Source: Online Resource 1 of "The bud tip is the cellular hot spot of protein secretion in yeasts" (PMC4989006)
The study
The authors use several kinds of microscopy to follow recombinant and native secretory proteins through and out of cells of the budding yeast Pichia pastoris (Komagataella), a host used for recombinant protein production.

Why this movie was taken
It is part of the short-term live imaging of a recombinant secretory protein. Strain CBS7435 constitutively expresses human serum albumin (HSA), with its native secretion leader, fused at its C-terminus to oxGFP, under the GAP promoter. Green shows the HSA-oxGFP fusion; there is no second marker. Cells grown in glucose minimal medium were put directly on a slide under a cover slip and viewed by epifluorescence. A 28-layer z-stack was taken every 2 min for 30 min. The movie is a single panel showing one layer, probably layer 12 judging from the file order (a companion movie shows layer 17); this is not labelled. No clock or scale bar is visible in the first and last frames.

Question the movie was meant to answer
Where in the living cell is the HSA-oxGFP signal, and does its distribution change over 30 min?

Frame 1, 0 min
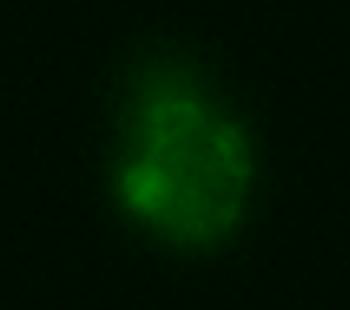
The system is a Pichia pastoris secretory pathway kept continuously loaded: the GAP promoter drives constant synthesis of HSA-oxGFP, and albumin's leader directs it into the ER. There HSA forms its many disulfides, while oxGFP is engineered to fluoresce in that oxidizing lumen. Correctly folded cargo normally moves through the Golgi into vesicles, which in budding yeasts travel along actin cables to sites of growth, chiefly the bud. Yeast ER consists mainly of the nuclear envelope and a cortical network under the plasma membrane, so slow folding or exit should make those compartments glow. Released protein would dilute into the medium and be hard to see.

At the start, the fusion is most concentrated in a rounded lobe at one flank. The companion layer of the same cell shows a closed, elongated ring whose flank end coincides with this lobe, so the lobe is probably perinuclear ER caught at its edge. That layer also shows that the cell is budding: a bud sits on the mother's cap, well away from the lobe, and reaches this layer only as haze beyond the cap. Weaker patches along the opposite periphery fit cortical ER, and the dim interior may include vacuole. No second marker confirms these identities, and constant expression means old and new protein cannot be distinguished.

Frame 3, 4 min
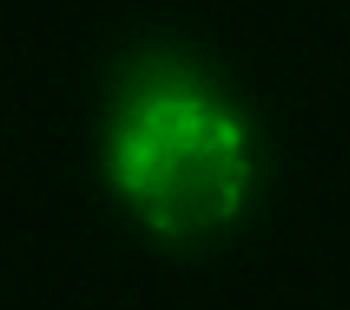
The nucleus is probably moving toward the bud, carrying its load of HSA-oxGFP in the perinuclear ER. In this layer the flank lobe broadens by 2 min, and by 4 min the strongest signal lies nearer the cap. The companion layer shows the cause: the perinuclear outline, in the far half of the mother at the start, lies beneath the bud neck by 4 min, having crossed almost half the mother's width. The bud keeps its angle on the mother, so the cell has slid a little but has not rolled in the plane. In large-budded P. pastoris the nucleus is known to sit near the neck before anaphase (PMC5626484), which fits a cell preparing to divide its nucleus.

HSA-oxGFP also occupies discrete patches around the periphery, as expected for cortical ER, and a large interior region excludes it, probably the vacuole. The patch on the side opposite the lobe stays in place as it brightens.

The cell's total light nearly doubles in these 4 min. Both layers and the bud rise about equally, so cargo moving into this layer cannot explain it. New synthesis would also be too slow, so a change in illumination, display or fluorophore state is likelier.

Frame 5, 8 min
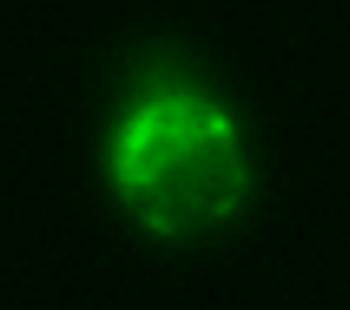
The perinuclear ER now holds most of the HSA-oxGFP seen here and lies under the bud neck. The separate patches on the loaded side join by 6 min into a continuous crescent, and by 8 min its strongest part is a band along the cell edge, with a weaker inner arm bordering the dim interior. In the companion layer a closed perinuclear outline covers the same ground, so the crescent is probably nuclear envelope and adjoining ER sheets cut off-centre. The dimmer pocket between band and arm is then probably the nucleus, and a large vacuole on its other side would press it toward the cap and flank.

The compact spot at the opposite shoulder persists and becomes more distinct. It could be a cortical ER knot or, less certainly, a Golgi stack beside an ER exit site; P. pastoris is known to have only a few of these. This spot and the lower patch on the same flank creep about 10 degrees in opposite senses around the edge, so in-plane rotation does not explain them, and the bud holds its angle. A slight tilt could. The cell's total light hardly rises, so the spot's brightening is local. No export is visible.

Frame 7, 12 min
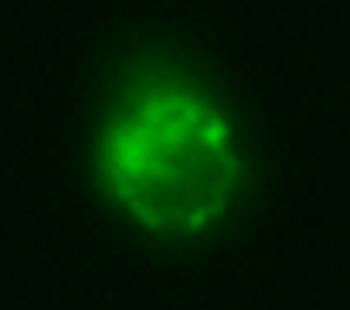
The nucleus stays inside the mother, beside the bud neck, while the ER around it keeps changing shape. By 10 min the edge band has condensed into a patch farther down the flank, separated from a cap at the bud end. By 12 min this patch is more diffuse and sends a tongue into the dim interior, perhaps ER squeezed between vacuole lobes.

The companion layer shows the perinuclear outline continuing through 10 and 12 min, lying obliquely from the flank to the cap with the large vacuole-like region against its inner side. The flank patch and the cap lie over its two ends. The pocket seen at 8 min has therefore left this layer without the nucleus itself leaving. The small dark hole in the cap may be the bud-facing end of the nucleus cut off-centre, or an opening in an ER sheet.

Around the vacuole-like region, separate patches now join into a thin, beaded rim, strengthening the case for cortical ER. The shoulder spot persists, so it is a lasting structure rather than a passing vesicle. The bud has not changed its angle, so ER and nucleus are moving inside a cell that is not turning in the plane. No export is visible.

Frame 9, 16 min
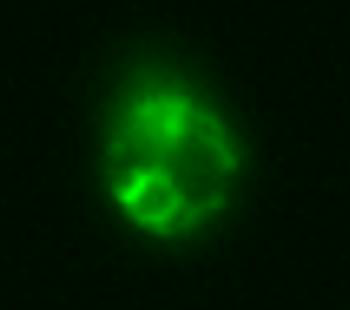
The nucleus is dividing, and HSA-oxGFP in its envelope makes the division visible. At 14 min the companion layer shows the nuclear outline stretched into a long body spanning most of the mother, from the bud neck to the far flank. By 16 min that layer holds a closed ring just under the neck, while this layer holds a second closed ring at the other end, against the cell edge beside the vacuole-like region. Two rings at once fit the two lobes of an anaphase nucleus. Budding yeasts keep the envelope intact while the nucleus becomes an hourglass and then a dumbbell (PMC10298490, PMC4102450), so the ER lumen can stay loaded throughout. No spindle or DNA marker confirms this.

The ring's interior is less dark than the presumed vacuole, as expected with glowing envelope above and below. One thick, bright segment suggests cargo-rich ER stacked against the envelope.

The shoulder spot is dimmer but in place at 14 min; by 16 min a thin, looped cortical strand lies there, and the lower spot is gone. The bud and mother outline stay put, so nuclear division explains the large central change better than a turning cell or a focus shift. Export remains unseen.

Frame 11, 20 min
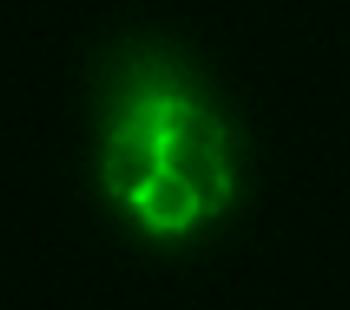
The dividing nucleus is now probably a dumbbell, with HSA-oxGFP lining both lobes and the bridge between them. The mother's ring persists through 18 and 20 min, widening slightly as it shifts from the flank toward the middle of that cell end. At 18 min a faint tongue reaches from the cap toward it; by 20 min a bright strand spans the gap. In the companion layer the other lobe forms a figure-eight across the bud neck at 18 min and straddles the neck at 20 min, as a nucleus squeezing into the bud would. The strand leads from the mother's ring toward that lobe, so the internuclear bridge is its simplest reading; a cytoplasmic ER strand running alongside would look similar.

Dark regions lie on both sides of the strand. These are probably vacuole lobes, so a single large vacuole looks too simple.

The mother envelope's thick segment is compact at 18 min, then projects outward as a knob, perhaps a junction with cortical ER or a cargo-rich ER sheet. The opposite cortex loses its looped strand, leaving weak patches. Cargo remains largely in ER-like membranes, with no visible export.

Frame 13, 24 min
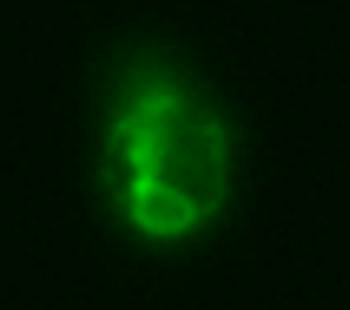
The mother's half of the nucleus is reshaped while its link toward the bud persists. Its ring stays closed but becomes clearly oval by 24 min, about one and a half times as long as wide, and flattened where it faces the larger dark, vacuole-like region. A vacuole lobe pressing on a deformable nucleus would explain this, although a tilted nucleus or oblique section could too.

The knob and the foot of the strand, separate at 20 min, are bridged by a bright segment along the envelope at 22 min and form one compact junction by 24 min. The strand shifts with it toward the near flank, narrowing the dark region there. In the companion layer the bud-side lobe still has a bright rounded end below the neck at 22 min; by 24 min it has narrowed to a column running through the neck into the bud. The strand is thus probably the bridge side of a nucleus still being drawn through the neck.

At 22 min, faint arms also reach from both sides of the envelope toward the cortex; the far one, still visible at 24 min, runs into a thin cortical rim. This supports a continuous ER, with HSA-oxGFP carried along as the membranes move. Export remains unseen.

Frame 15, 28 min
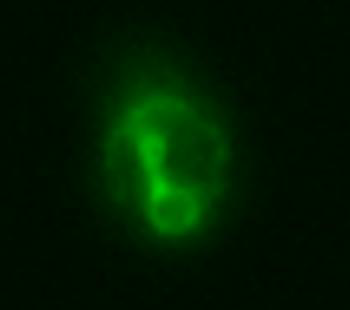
The mother's nucleus and the strand leading toward the bud keep changing shape, but HSA-oxGFP stays within the same connected membranes. At 26 min the nuclear ring is still flattened toward the large vacuole-like region and drawn to a point where the far arm leaves it, as if tethered to cortical ER there. By 28 min that arm has faded and the ring is about 15% narrower. A deformable nucleus released from vacuole pressure or a tether would change this way, but a slice farther from its equator would also look smaller.

The junction persists throughout, while the strand nearly fades from this layer at 26 min and returns by 28 min as a thick column widening toward the cap. The companion layer still shows a column through the bud neck at 26 min, so the connection had moved in depth rather than broken. By 28 min that column has shrunk to a bright patch at the neck with a weak tail, as if most of the bud-side lobe had passed through or out of that layer.

The near-flank dark region, narrowed at 24 min, widens again, so that rearrangement was reversible. A thin cortical rim now continues from the cap around the far side, and export remains unseen.

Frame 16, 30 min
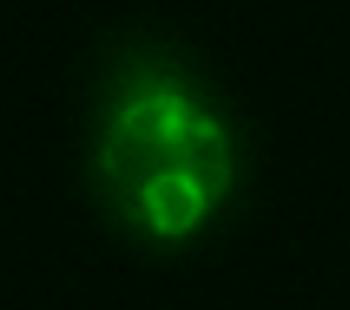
The mother's nucleus now stands as a separate ring, and its bright connection toward the bud is gone. The companion layer no longer shows a column through the neck either, only a small looped outline at the bud's base and a short tail below it. This fits the end of nuclear division, when the bridge is cut and each cell keeps its own envelope, but a bridge lying between or beyond the two layers would look the same.

The ring is about a quarter wider than at 28 min, with a clearer center, which favors a cut nearer the nuclear equator over real shrinkage followed by growth. Its sides are straighter and angular, so vacuole lobes may be pressing on the envelope, or it may be relaxing after losing the bridge. The near-side junction is gone, and the brightest envelope segment is on the far side. A cap patch, a separate far-shoulder patch and faint haze replace the strand.

Over 30 min, HSA-oxGFP remains mainly in perinuclear and cortical ER-like membranes, and much of its change of position follows the dividing nucleus. The cell's total light has fallen by about a third from its peak, but bleaching or illumination could cause that. Export is never visible, though diluted secreted protein could escape detection.

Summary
The cell is set up to make HSA-oxGFP constantly; its leader directs it into the ER, where albumin forms disulfides and folds before normally moving through the Golgi and vesicles to the medium. The movie shows only the steady-state pool, so old and new protein cannot be distinguished. The cell is budding, with the bud outside this layer and visible in the companion layer, and its nucleus probably divides during the movie. At 0 min a flank lobe marked one edge of the perinuclear ER. By 4 min the nucleus had moved under the bud neck, and at 8 min this layer cut its envelope as a flank crescent. A beaded cortical rim was clear by 12 min. At 14 min the nucleus stretched across the mother, and by 16 min two rings were present, one in each layer. The mother's ring persisted to the end. A strand, probably the internuclear bridge, joined it to the cap from 20 min, faded from this layer at 26, returned at 28 and was gone at 30. The ring became oval (24 min), then angular (30 min). The bud held its angle, so turning in the plane is not the cause.

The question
The movie answers partly. HSA-oxGFP lies mainly in ER-like membranes: a perinuclear ring (16, 24 and 30 min), cortical patches or rim (8 to 30 min) and a strand leading from the ring toward the bud (20, 24 and 28 min). Large vacuole-like interiors remain dim. The identification rests on shape, because no second marker confirms ER, nucleus or vacuole. The distribution clearly changes over 30 min, and the largest changes follow the nucleus as it moves to the neck and divides; depth shifts still limit what one layer can show. Neither a sustained shift to another compartment nor export is visible, although dilute secreted protein would escape detection. Total light doubled by 4 min, then fell by about a third from its 12 min peak, in both layers alike. Illumination, display, bleaching and real protein change cannot be separated, so it does not measure synthesis or secretion.

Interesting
The ER cargo reveals what looks like a closed nuclear division: stretched nucleus at 14 min, two rings at 16 min, a strand between them at 20 min and no visible link at 30 min. Confidence is fairly high, because another movie of the study shows the same sequence of ring, dumbbell and two rings. The exact time of separation is uncertain; a histone or spindle marker in full z-stacks would fix it.

The mother's envelope is unevenly loaded: its brightest segment faces the near flank at 16 min, becomes the strand junction at 24 min, and lies on the far side at 30 min. This could mark cargo-rich ER, stacked sheets, the base of the bridge or a slow-folding pool. I am confident of the unevenness but not its cause; an inert ER-lumen marker for comparison, plus FRAP, would help.

The compact shoulder spot, bright at 8 min and lost by 16 min, could be a Golgi-ER exit site or a cortical ER knot. Confidence is low; co-imaging Sec13 and Sec7 markers would test this, with faster stacks showing whether it dissolves or leaves the layer.

